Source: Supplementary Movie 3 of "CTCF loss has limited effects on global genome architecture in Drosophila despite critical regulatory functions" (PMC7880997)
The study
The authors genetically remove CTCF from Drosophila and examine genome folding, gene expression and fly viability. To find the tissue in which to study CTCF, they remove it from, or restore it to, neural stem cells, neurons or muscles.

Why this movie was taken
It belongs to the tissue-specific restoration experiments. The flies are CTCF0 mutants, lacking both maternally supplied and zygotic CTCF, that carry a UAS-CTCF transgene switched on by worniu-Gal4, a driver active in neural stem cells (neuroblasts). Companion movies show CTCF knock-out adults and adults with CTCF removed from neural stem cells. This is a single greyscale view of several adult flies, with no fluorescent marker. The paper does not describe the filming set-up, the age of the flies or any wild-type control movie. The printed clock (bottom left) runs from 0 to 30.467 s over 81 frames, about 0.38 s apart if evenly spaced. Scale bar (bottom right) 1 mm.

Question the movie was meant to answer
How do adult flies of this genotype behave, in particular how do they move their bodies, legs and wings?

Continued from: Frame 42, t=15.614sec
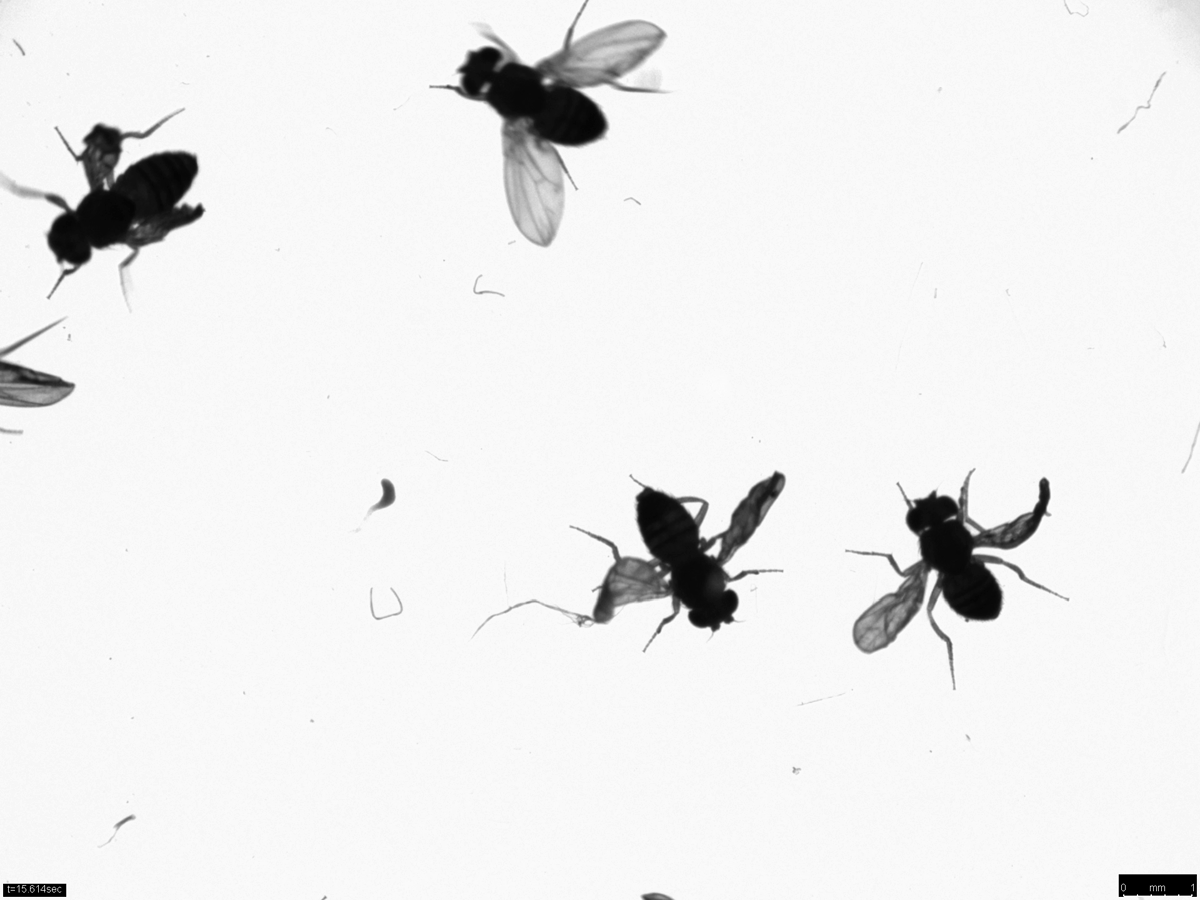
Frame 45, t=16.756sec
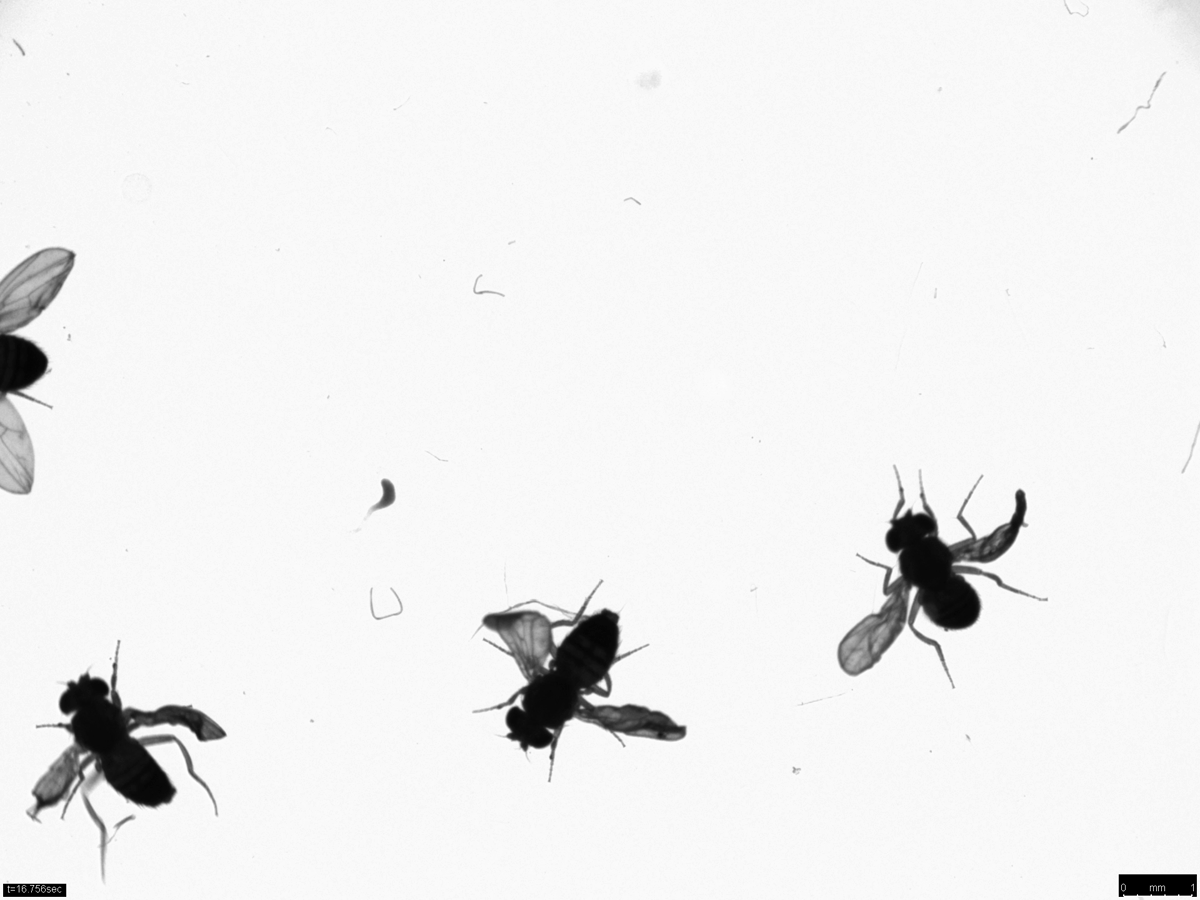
The central fly ends its probable grooming bout and returns to walking, so its nervous system can hand the hind legs back to locomotion. It runs forward about 1.3 mm (3-4 mm/s) while turning right nearly 40°, then slows into a right sidestep and pivot, totalling about 70°. Its hind legs are now spread, and its crumpled wing stays about 65° from the abdomen. A blunt tip now projects from the abdomen, perhaps extended terminal segments or body tilt.

The fly with two flat wings covers about 4.8 mm (12-13 mm/s) while turning left roughly 60°, bringing its head to the abdomen tip of the walking fly with two crumpled wings. Vision may have guided this approach, but a chance encounter is equally possible; pursuit cannot be claimed.

Another fly with deformed wings walks in steadily, head first, at about 4 mm/s, one hind leg smeared. The curled-wing fly sidesteps only 0.3 mm, then stands with both forelegs forward, possibly probing or between grooming strokes.

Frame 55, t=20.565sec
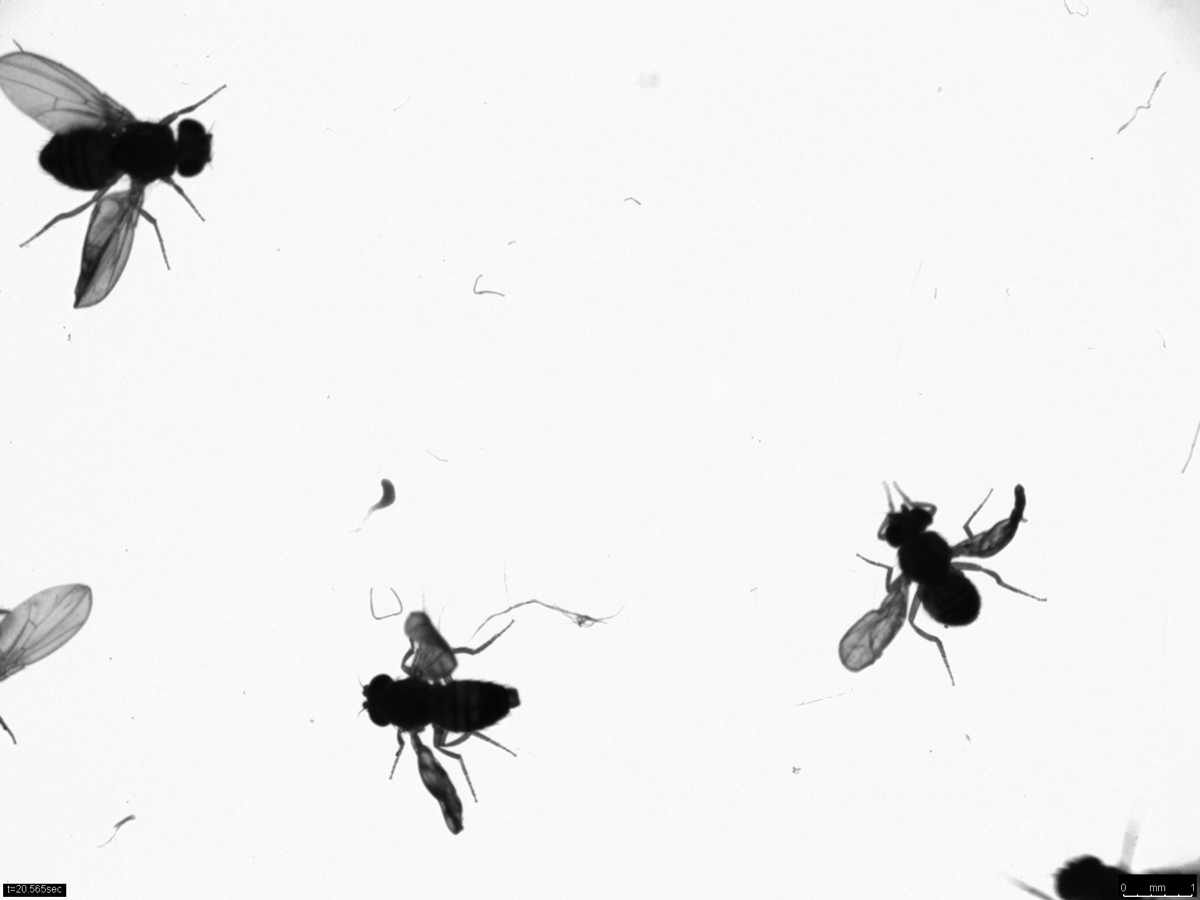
The curled-wing fly is now probably grooming its head, which strengthens that reading of its earlier forelegs-forward stance over probing. For 3.8 s its thorax, middle legs and hind legs stay planted while its forelegs change from extended to bent around the head, and the head tilts. Ventral nerve cord circuits can therefore assign forelegs and neck to one task while four legs support the body, although individual strokes are unresolved.

The central fly walks in bouts: after a pause it steps about 0.8 mm forward, pauses again, then turns right roughly 40° and advances another 1.2 mm. Its crumpled wing stays near 60° from the abdomen, but its bent-tip wing looks narrower and lies farther forward. The hinge may have moved, actively or passively, though body roll could mimic this.

The fly with two deformed wings walks out at 2-3 mm/s. A newcomer holds its flat wing near 25° and its partly folded wing near 65°, again unequal within one animal.

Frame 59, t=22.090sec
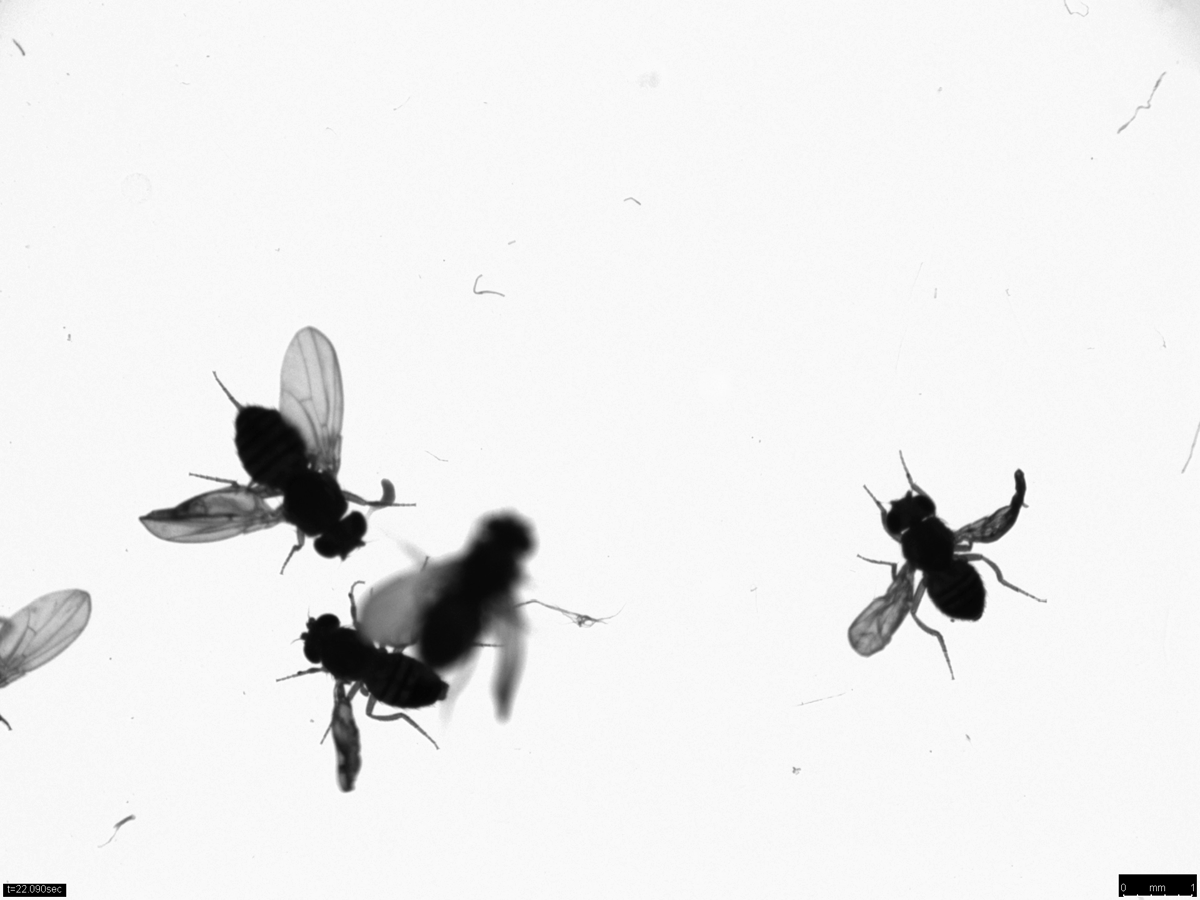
The curled-wing fly cycles its forelegs through the stages expected of head grooming, so its ventral nerve cord seems able to sequence them. They bend around the head, blur in front of it, come together ahead as if rubbing, then part, while the middle and hind feet stay planted.

A fly at another height crosses the central fly head first at 5-7 mm/s. Its constant blur favours walking on a second surface, perhaps a lid, over the jump I considered earlier. If that surface is overhead, its feet must be gripping it upside down.

The central fly barely moves during the crossing, then turns right about 20° as it steps about 0.6 mm. A passing shadow may have prompted this, but the fly already walks in spontaneous bouts.

The newcomer turns right about 70° at 9 mm/s, then slows. Its left foreleg reaches the deposit's tail, after which it turns left about 25° and stops with a leg across the deposit. Flies taste with their feet, so tarsal taste or touch may have stopped it, though nearby flies could too.

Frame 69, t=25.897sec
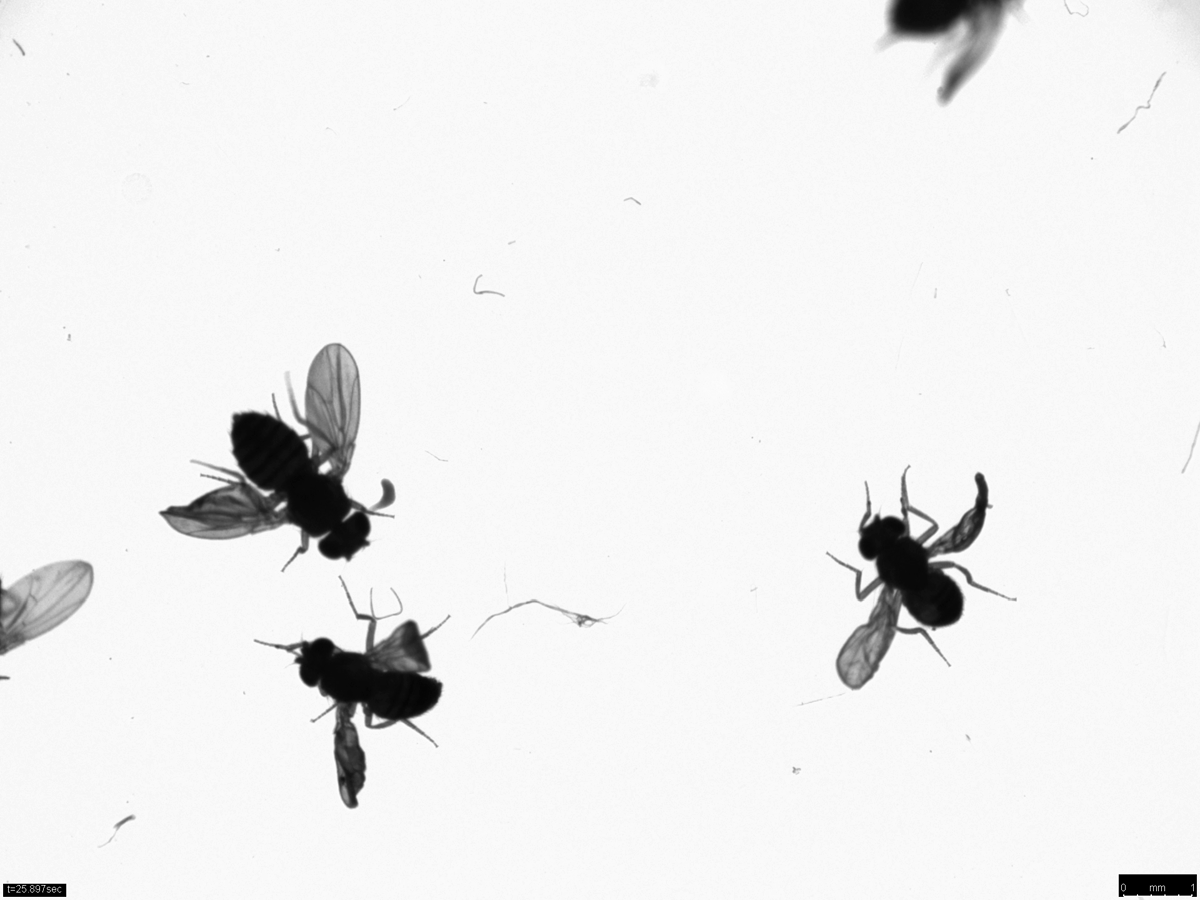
The fly at the deposit is probably grooming a wing with a hind leg, so its ventral nerve cord can assign that leg to cleaning while the others hold the body still. After about 24.8 s its hind legs leave the abdomen tip, one coming beside the flat wing. That wing narrows and swings about 10° outward, and both wings end foreshortened while the thorax hardly moves. The legs may have pushed them or hinge muscles may have tilted them; slight body tilt could contribute. No stroke, beating or feeding is resolved, so taste arrest remains unproven.

The out-of-focus fly runs about 10 mm/s, slows to 2-5 mm/s, then stands nearly two seconds at unchanged blur. This rules out a jump for this animal and strongly supports attachment to a second surface.

The curled-wing fly leaves its planted grooming stance, extending its forelegs and shuffling about 0.4 mm. The central fly mostly stands, its foreleg bending by the head, then reaching forward, perhaps grooming. Another fly meanwhile runs by at about 14 mm/s without stirring either.

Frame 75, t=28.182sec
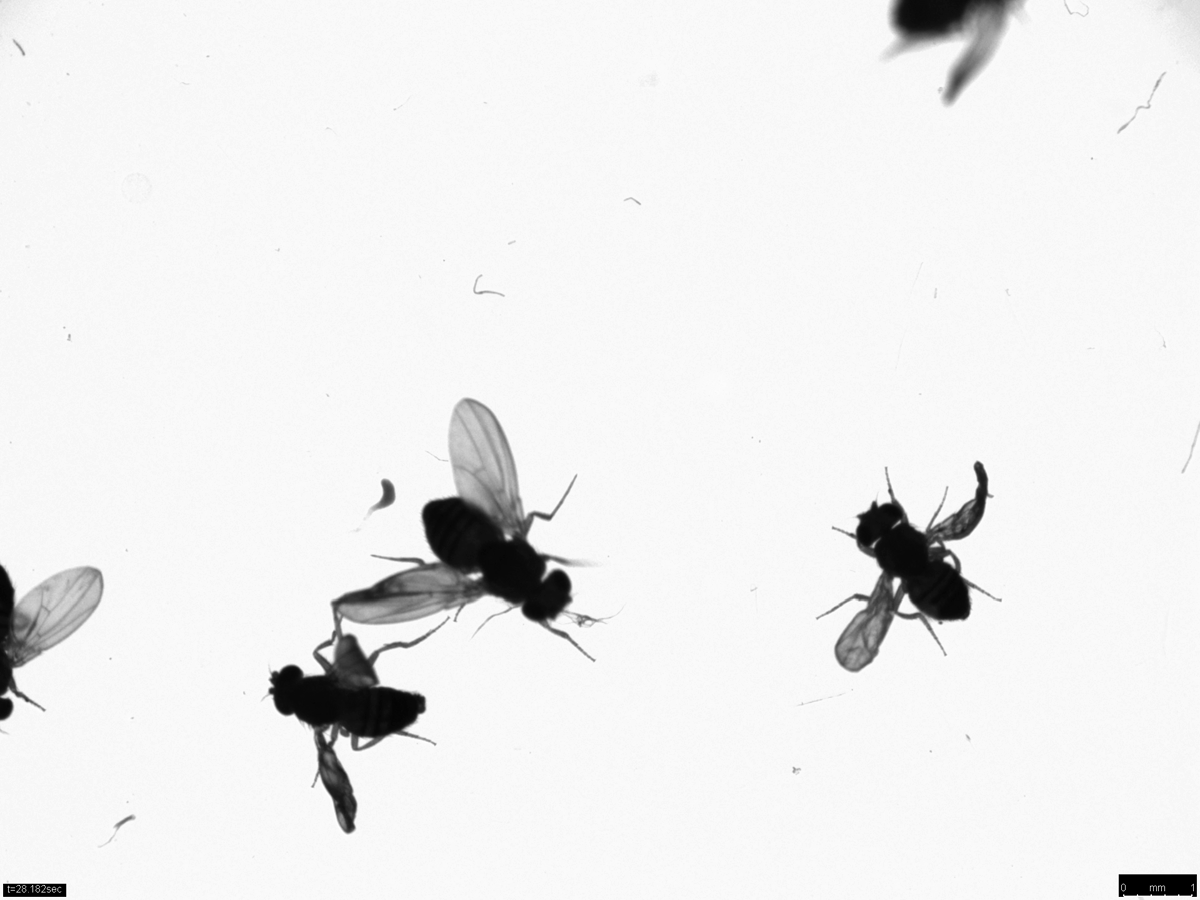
The fly by the deposit ends its stationary bout and walks away, so its nervous system can release the hind legs from probable grooming back to locomotion. Until about 27.4 s its hind legs kept shifting between the side of the flat wing and outward positions while its thorax stayed put. It then stepped about 0.7 mm and moved forward and left by about 2.5 mm (6-7 mm/s). Both wings regain their broad outline as it leaves, so their earlier foreshortening was reversible, fitting leg pushing or hinge tilt.

The central fly repeatedly bends one foreleg to its head and extends it, now supporting head grooming. The passing fly's head comes to its raised legs, and one foot ends at the passer's folded wing tip; it shifts about 0.4 mm away, possibly fending after touch. Its bent-tip wing swings forward, perhaps pushed by its legs, since no beating is resolved.

The curled-wing fly only repositions its legs; the out-of-focus fly stays standing.

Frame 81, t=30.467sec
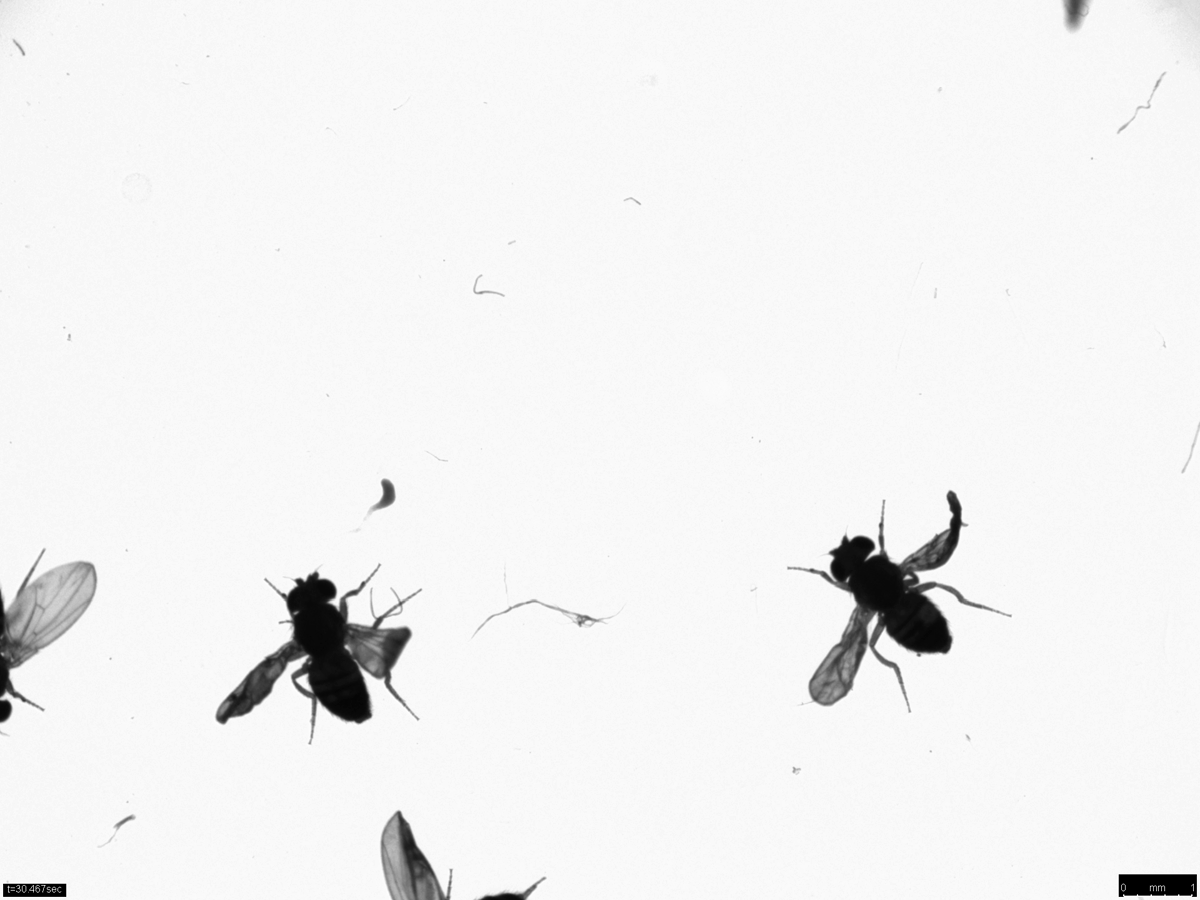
The central fly leaves probable grooming for a slow right turn, so the legs it used to fend or groom return to support. As the passing fly runs off at about 11 mm/s, curving right nearly 60°, one of the central fly's right legs sweeps backward. It then pivots gradually and steps about 1 mm around 30 s, turning about 60° overall. Its bent-tip wing settles back from about 100° to 65° from the abdomen, supporting leg pushing as the cause of the forward swing, while its crumpled wing stays near 60-65°.

The curled-wing fly sidesteps left about 0.5 mm without turning. The out-of-focus fly turns and walks away, so its long stand was also reversible.

By the end, these flies have shown running, steering, standing and probable grooming, but no resolved wing beating or clear flight. Without controls here, restored neuroblast CTCF cannot be credited with the leg behaviour, nor its absence elsewhere blamed for the wing defects.

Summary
Restored neuroblast CTCF was expected to supply the stem cells that build brain and ventral nerve cord, with muscle left without it. In these adults, descending commands evidently reach leg circuits and leg muscles generate force. Flies ran and steered early (0-2 s, 8-15 mm/s), and later covered up to about 10 mm in 0.38 s (26 mm/s). They paused, reversed a turn and restarted (3-11 s), and ran curved paths with legs smeared as expected for a tripod (11.8 s). Planted flies brought legs to abdomen, head or wing, probably grooming (14-28 s), then walked again. One fly stood on a second surface and walked off (22-30 s).

Wings stayed mostly out from the body, many folded or crumpled, without resolved beating.

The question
Largely answered for the legs. The flies hold themselves upright, walk, turn, sidestep, stop and restart, so leg control is clearly functional (0.8-1.5, 4.6-6.9, 10.7-12.6 and 30.5 s). Most runs, at 8-16 mm/s, lie in the lower part of the 7-45 mm/s reported for wild type (PMC3545443). Legs probably also groom (14.1-14.8, 20.6-28.2 s), though stroke rhythm is unresolved. Wings are usually held out, even when flat (0 and 16.8 s); some are drawn partly back (12.2 and 14.1 s). No fly clearly beats its wings or flies, but sampling every 0.38 s could miss brief attempts, and flight was not tested.

The companion movies look very different. CTCF knock-out adults mostly lie on their side or back moving their legs; the one that stays upright mainly pivots, then makes one lunge of about 1.3 body lengths. Flies with CTCF removed from neural stem cells mostly shuffle or push at one another in place, several on their sides. A tracked fly moved over half a body length per 0.38 s in about a quarter of intervals here, against 2% or fewer in the neural stem cell removal movie. This fits neuroblast CTCF being enough for walking, but age and handling may differ, the starting genotypes are not identical, and no wild type was filmed, so a normal gait cannot be claimed.

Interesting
First, unrescued flies lacking all CTCF failed to emerge from the pupal case in earlier work (PMC6116963), yet these emerged and run. Neuroblast CTCF may therefore support both emergence and walking. Fairly sure of the contrast, less sure of the cause, since the driver might also act elsewhere. Stain for CTCF across tissues, and film driver-only and transgene-only siblings.

Second, wing form varies between flies and between the two wings of one fly (6.9, 16.8 s), and even flat wings stay out while legs work well (0, 15.6 s). Because bursicon circulates to both wings, asymmetry suggests local folding or damage, although weak expansion could leave wings prone to both. The companion movies show crumpled wings but none as flat as the best here, so expansion may be partly restored. Sure of the forms, unsure of the cause. Film eclosion and expansion in isolated, age-matched flies, measure bursicon release, add muscle CTCF, and record wing motor neurons.

Third, a clear droplet leaves a spot on previously clean dish where a fly's abdomen tip had been (14.5 s). The spot loses about 90% of its darkness by 30 s, as drying fluid would, so the hindgut can probably expel fluid without CTCF in its muscle. Fairly sure of excretion; muscle genotype is assumed. Count dyed-food deposits and stain hindgut muscle for CTCF.

